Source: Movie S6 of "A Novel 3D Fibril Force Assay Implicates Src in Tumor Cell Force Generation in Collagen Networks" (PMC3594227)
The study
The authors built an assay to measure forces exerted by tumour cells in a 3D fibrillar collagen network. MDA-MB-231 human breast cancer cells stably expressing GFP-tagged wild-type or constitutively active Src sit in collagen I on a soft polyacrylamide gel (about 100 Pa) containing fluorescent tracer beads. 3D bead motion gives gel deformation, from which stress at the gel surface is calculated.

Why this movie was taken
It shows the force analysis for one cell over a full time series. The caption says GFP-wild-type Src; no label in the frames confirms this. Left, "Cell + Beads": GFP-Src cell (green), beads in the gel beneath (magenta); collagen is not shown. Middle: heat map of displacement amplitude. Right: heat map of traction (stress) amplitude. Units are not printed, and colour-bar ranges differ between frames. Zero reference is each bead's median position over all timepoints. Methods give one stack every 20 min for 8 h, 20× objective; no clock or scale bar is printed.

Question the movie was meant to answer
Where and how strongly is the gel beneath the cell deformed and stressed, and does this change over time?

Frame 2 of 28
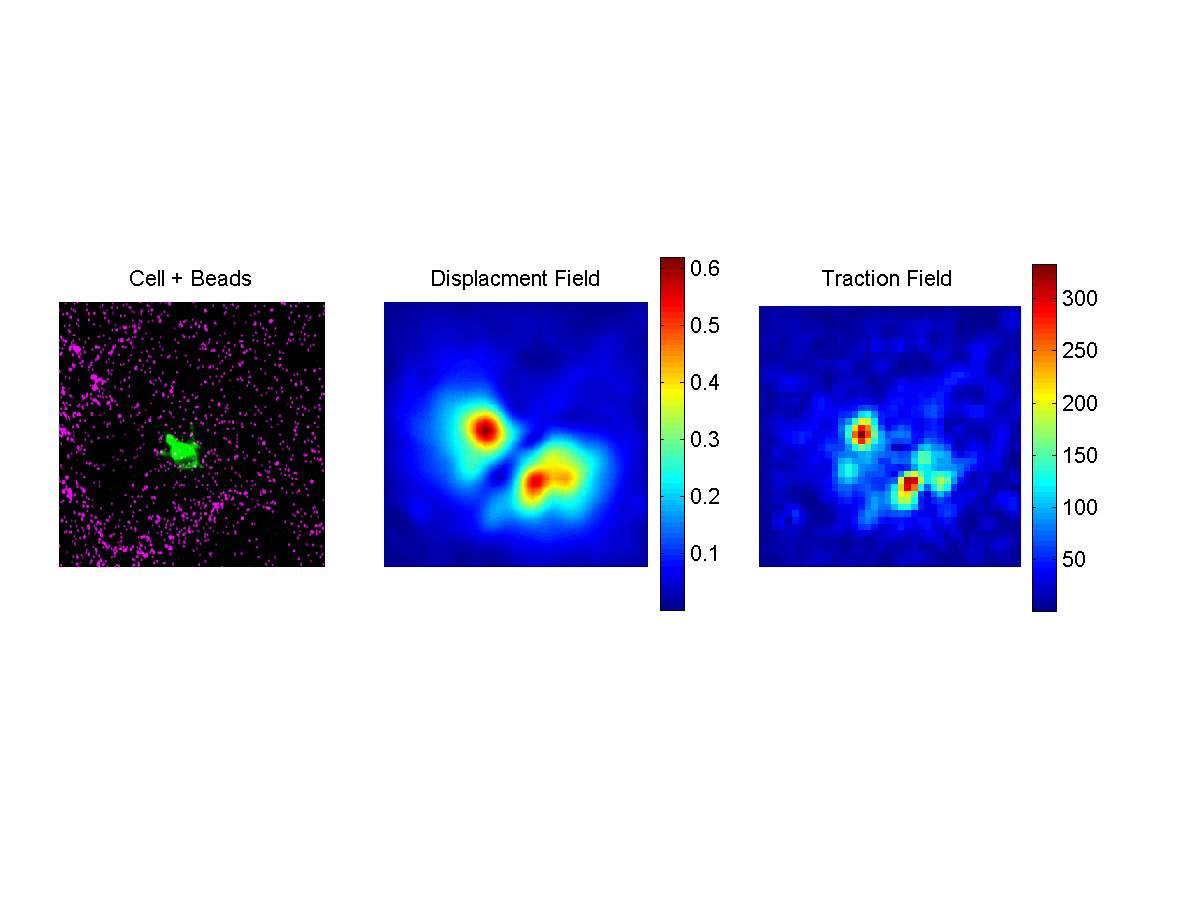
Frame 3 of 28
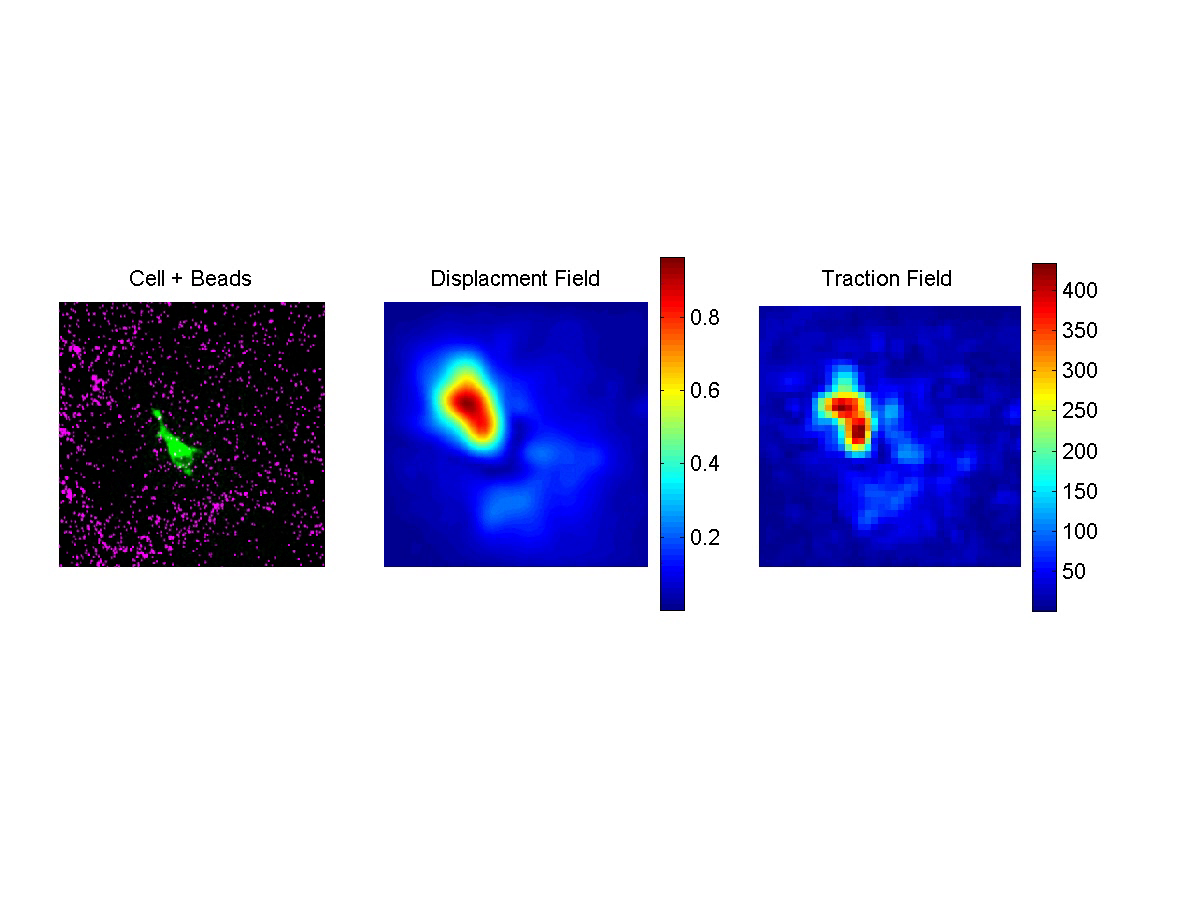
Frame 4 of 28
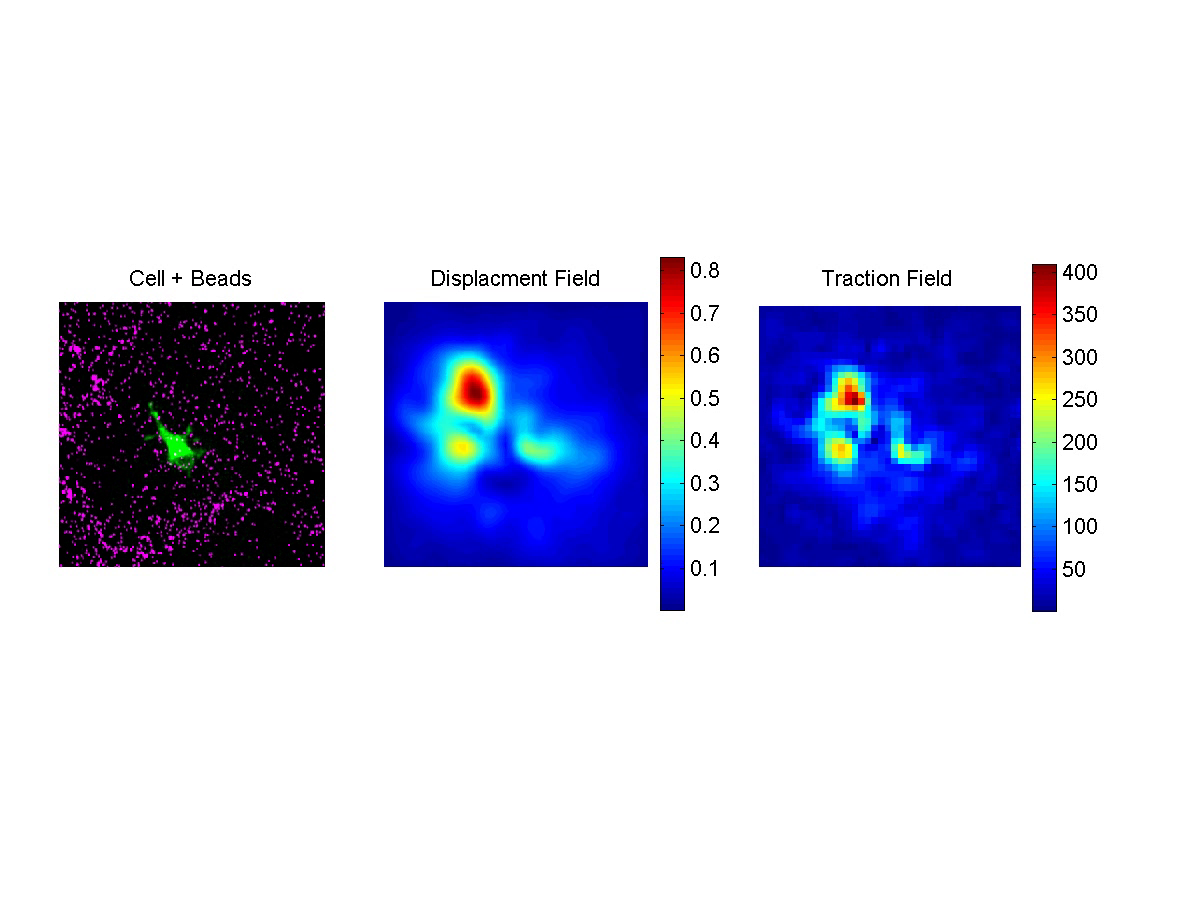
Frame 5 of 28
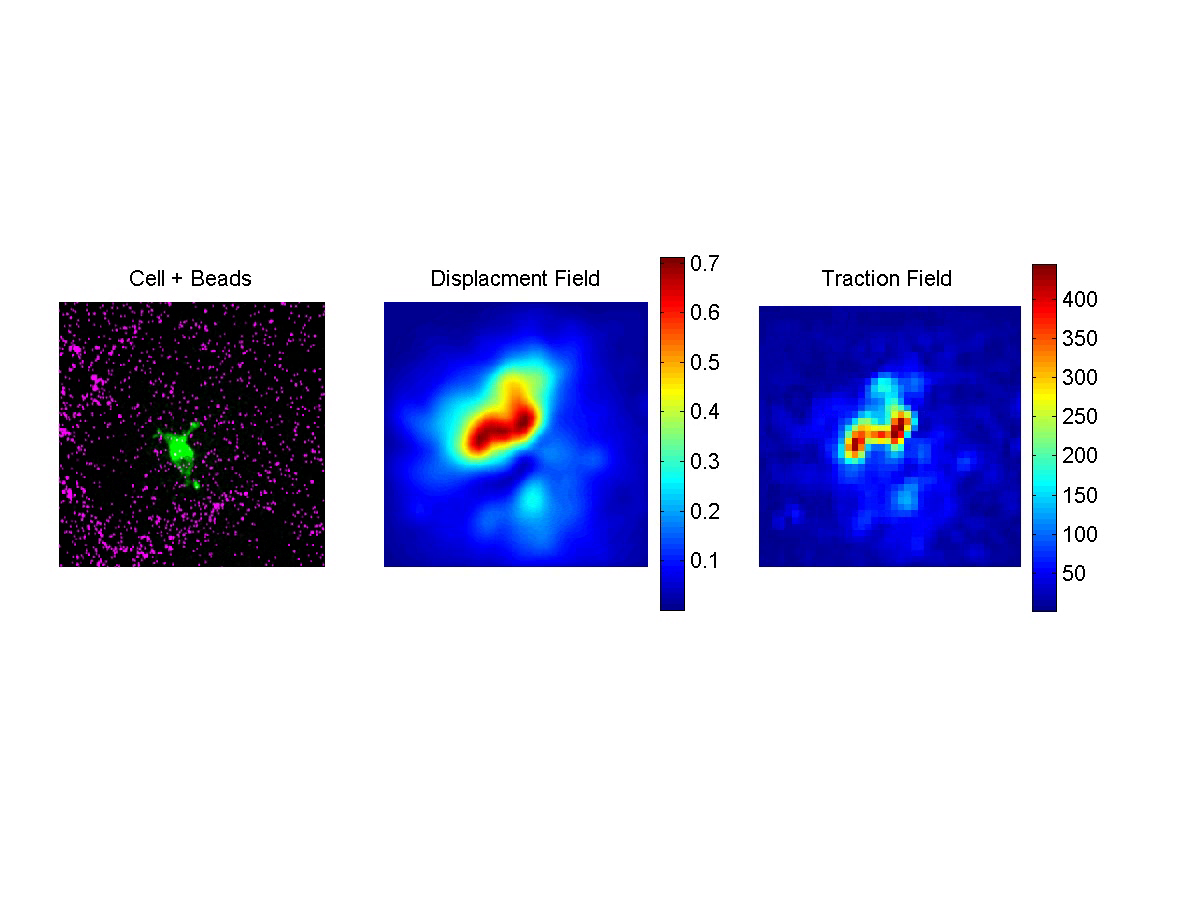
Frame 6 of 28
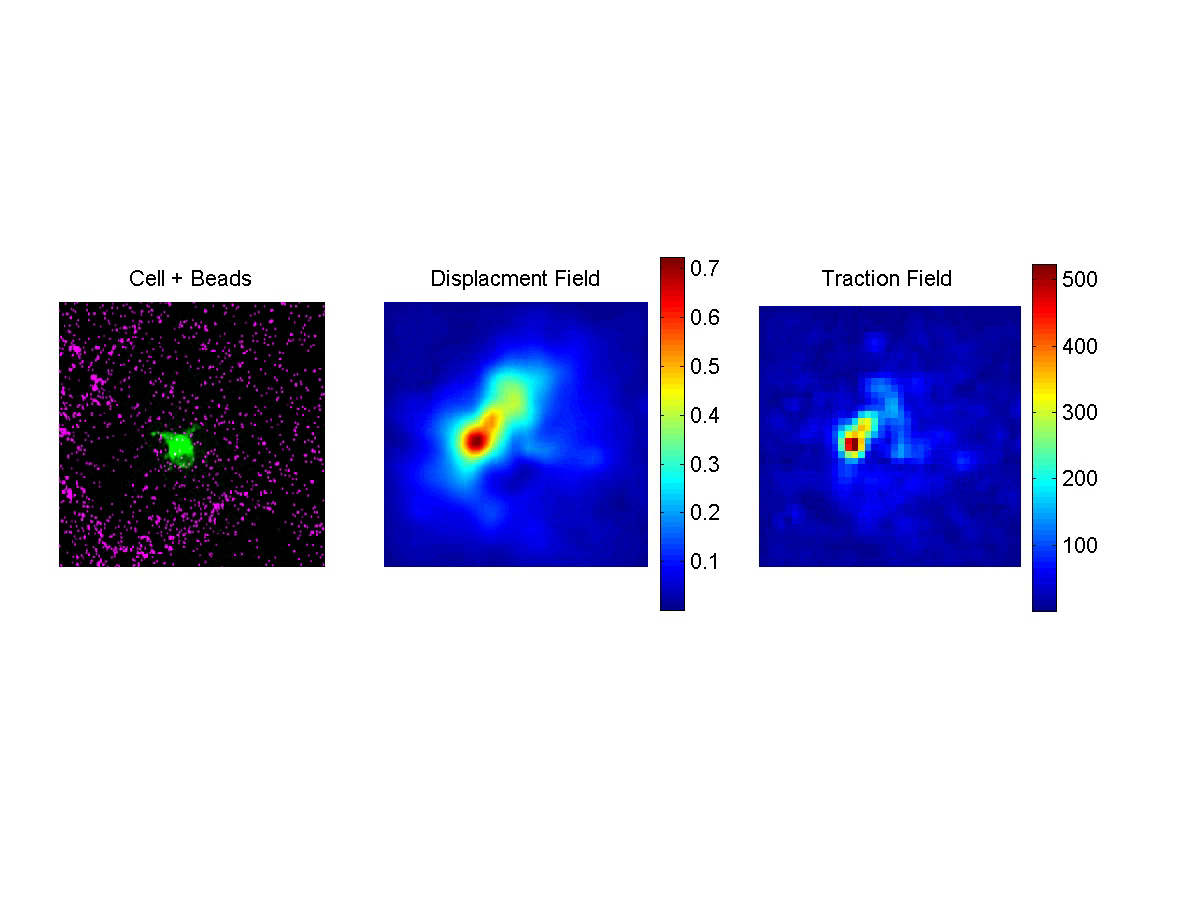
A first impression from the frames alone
The same paired rear site is strongly loaded in two single-frame bursts about 22 frames apart. Seen: in frame 2 and again in frame 24 the rear/far-flank gel becomes one of the strongest sites (about 0.55-0.6, then 0.43 in displacement). Both times it is a side-by-side double spot at nearly the same place in the map, and both times it is mostly gone in the next frame. A weak version of the pair shows in frames 20, 23, 27 and 28. Cell shape differs between the bursts: compact and ragged in frame 2, spindle with a far-flank spike in frame 24. The notes treat the two bursts separately and claim recurrence only for frames 19-28. Inference: a lasting two-point collagen-gel link can be engaged by different cell shapes hours apart (about 7 h at the stated 20 min interval), so the matrix may fix where force lands while the cell chooses when. Alternative: two well-sampled bead clusters always shape the interpolated map there.

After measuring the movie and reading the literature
A cancer cell tugs one rear patch twice
One breast cancer cell in collagen pulled the same patch of collagen and underlying gel towards itself for a single time point, twice, 22 frames apart; the tugs are real, but other places around this cell are also tugged repeatedly and the 'two fixed points' in the map are unproven.

First, what is missing: no test here can show that the same fibres are re-used, because fibres were not traced in 3D, and there is one cell. The claim kept is narrow: in 1 cell, one rear patch is tugged in 2 of 28 frames.

A breast cancer cell sits almost still in collagen above a bead-filled gel. The first reader saw one rear patch light up in frames 2 and 24, each time as two spots for one frame. Inverting the colour maps with each frame's own scale confirms it: left spot 0.23, 0.54, 0.16 over frames 1-3 and 0.25, 0.41, 0.11 over frames 23-25, right spot alike, within 2-6 map pixels.

The best check came from Movie S4, which is the same recording, mirrored and offset by one frame, with collagen shown (730 of 840 beads match). There, 32 beads move inward by a median 0.27 um in frame 2 and 0.16 um in frame 24, and by at most 0.07 um in every other frame. Frame 24 is only at the edge of the chance range. Collagen, measured separately with beads masked, is inward most strongly in the same two frames, rank 1 and 2 of 28. An earlier cruder collagen test had failed in frame 24.

Against the stronger reading: the two spots rise and fall together (r=0.92), displacement shows one patch with a shallow dip, and the dip is in weak frames too. The doubleness is probably sampling, although my simulation was weak. The bead patterns of the two bursts resemble each other (r=0.40), but with the mean pull removed 4% of unrelated frame pairs do as well. The site is not special: 4 of 12 sectors around the cell show repeated single-frame bursts, and load returns to fixed places across the map far above a rotated null (5.83 v 1.15 revisits per peak), which fixed beads could also produce.

'Different cell shapes' needs trimming: a short spike leaves the same corner in both bursts, yet frames 27-28 have a spike without a burst. In frame 2 the front is shortened and unloaded; frame 24 lacks this. The cause is untested.

The paper shows a snapshot and time averages, not bursts. Periodic front and rear pinching is known in fibroblasts (PMC9395190). What is left is a modest new case: a real repeated tug carried by collagen, in one cell, with matrix memory unproven.

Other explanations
1) Two lasting collagen-gel anchors (first reader). The test needed is 3D tracing of individual fibres from cell to gel at both times; it cannot be run on a projected movie. For: collagen moves with the beads at both times; load revisits fixed places far above chance (5.83 revisits per peak within 6 px; rotated null 1.15, max 1.60; 8-px-jitter null 1.43, max 1.84). Against: the spots act as one patch, the gap has few beads, pattern similarity is marginal once mean pull is removed. The revisit test does not separate anchors from fixed bead sampling. About 0.2 for two anchors, 0.25 for any single lasting link.
2) Sparse sampling makes the doubleness. For: same dip in weak frames. One smooth patch on the real S6 beads gave a false pair in about 30% of noisy runs. Against: 0% without noise, and my interpolation did not reproduce the authors' spots even with all beads, so the test is weak. About 0.65, for the doubleness only.
3) Burst is an artefact of one or two beads, drift or a repeated frame. Against: 32 beads, local, and collagen agrees. About 0.03.
4) Median reference shows release as load. True elsewhere (front beads outward in frames 9-10) but here both events are inward. About 0.03.
5) A cell that hardly moves keeps pulling the same surroundings by chance, no memory. For: 4 of 12 sectors have repeat bursts. Not separable; the leading alternative to rival 1, about 0.6.

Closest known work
Nearest: PMC9395190 (opened in part): fibroblasts in a 3D cell-derived matrix form myosin-driven force dipoles on both sides of the nucleus that locally and periodically pinch the matrix. Same: intermittent, separately timed front and rear pulls. Differs: fibronectin matrix, 5 min sampling. Left as new: return of an inward tug to one measured patch 22 frames later under a nearly stationary tumour cell in collagen, in 1 cell.
PMC6946139 (opened in part): in endothelial sprouts a protrusion retraction pulls beads toward it. Differs: sprouts, minutes.
PMC2764386 (opened in part): fibroblasts in collagen generate force by on-the-spot protrusion and retraction. Differs: no site revisited hours apart in the passages read.
PMC9098560 (opened in part): bladder cancer cells in collagen, opposed front and rear fibre displacement. Differs: no revisited site in the passages read.
PMC6414652, PMC5292691: search hits only, not opened.

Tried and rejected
One-or-two-bead artefact. Flipped or rotated panels (identity fits best); the heat panel may cover a slightly wider field (0.85 scale r 0.33 v 1.0 r 0.30), and site-level bead and collagen values use that 0.85 fit. With scale 1.0, 24 beads gave mean inward 0.38 and 0.16 um, 96% and 79% inward, so frame 24 is weaker. Two wrong S4 registrations discarded. Frames 27-28 means spoiled by mistracked beads; several near-cell sectors also read high there. First collagen test noise-limited, replaced by drift-corrected and bead-masked tests. In those, collagen at the front site does not follow the strong front heat in frames 1-4 consistently (for example about -0.5 in frames 3-4 with red minus green), probably because the moving cell process contaminates it, so collagen tracking is trusted only away from the cell. Bead-subset test uninformative. 'Weak version only late' rejected: also frames 1 and 7.

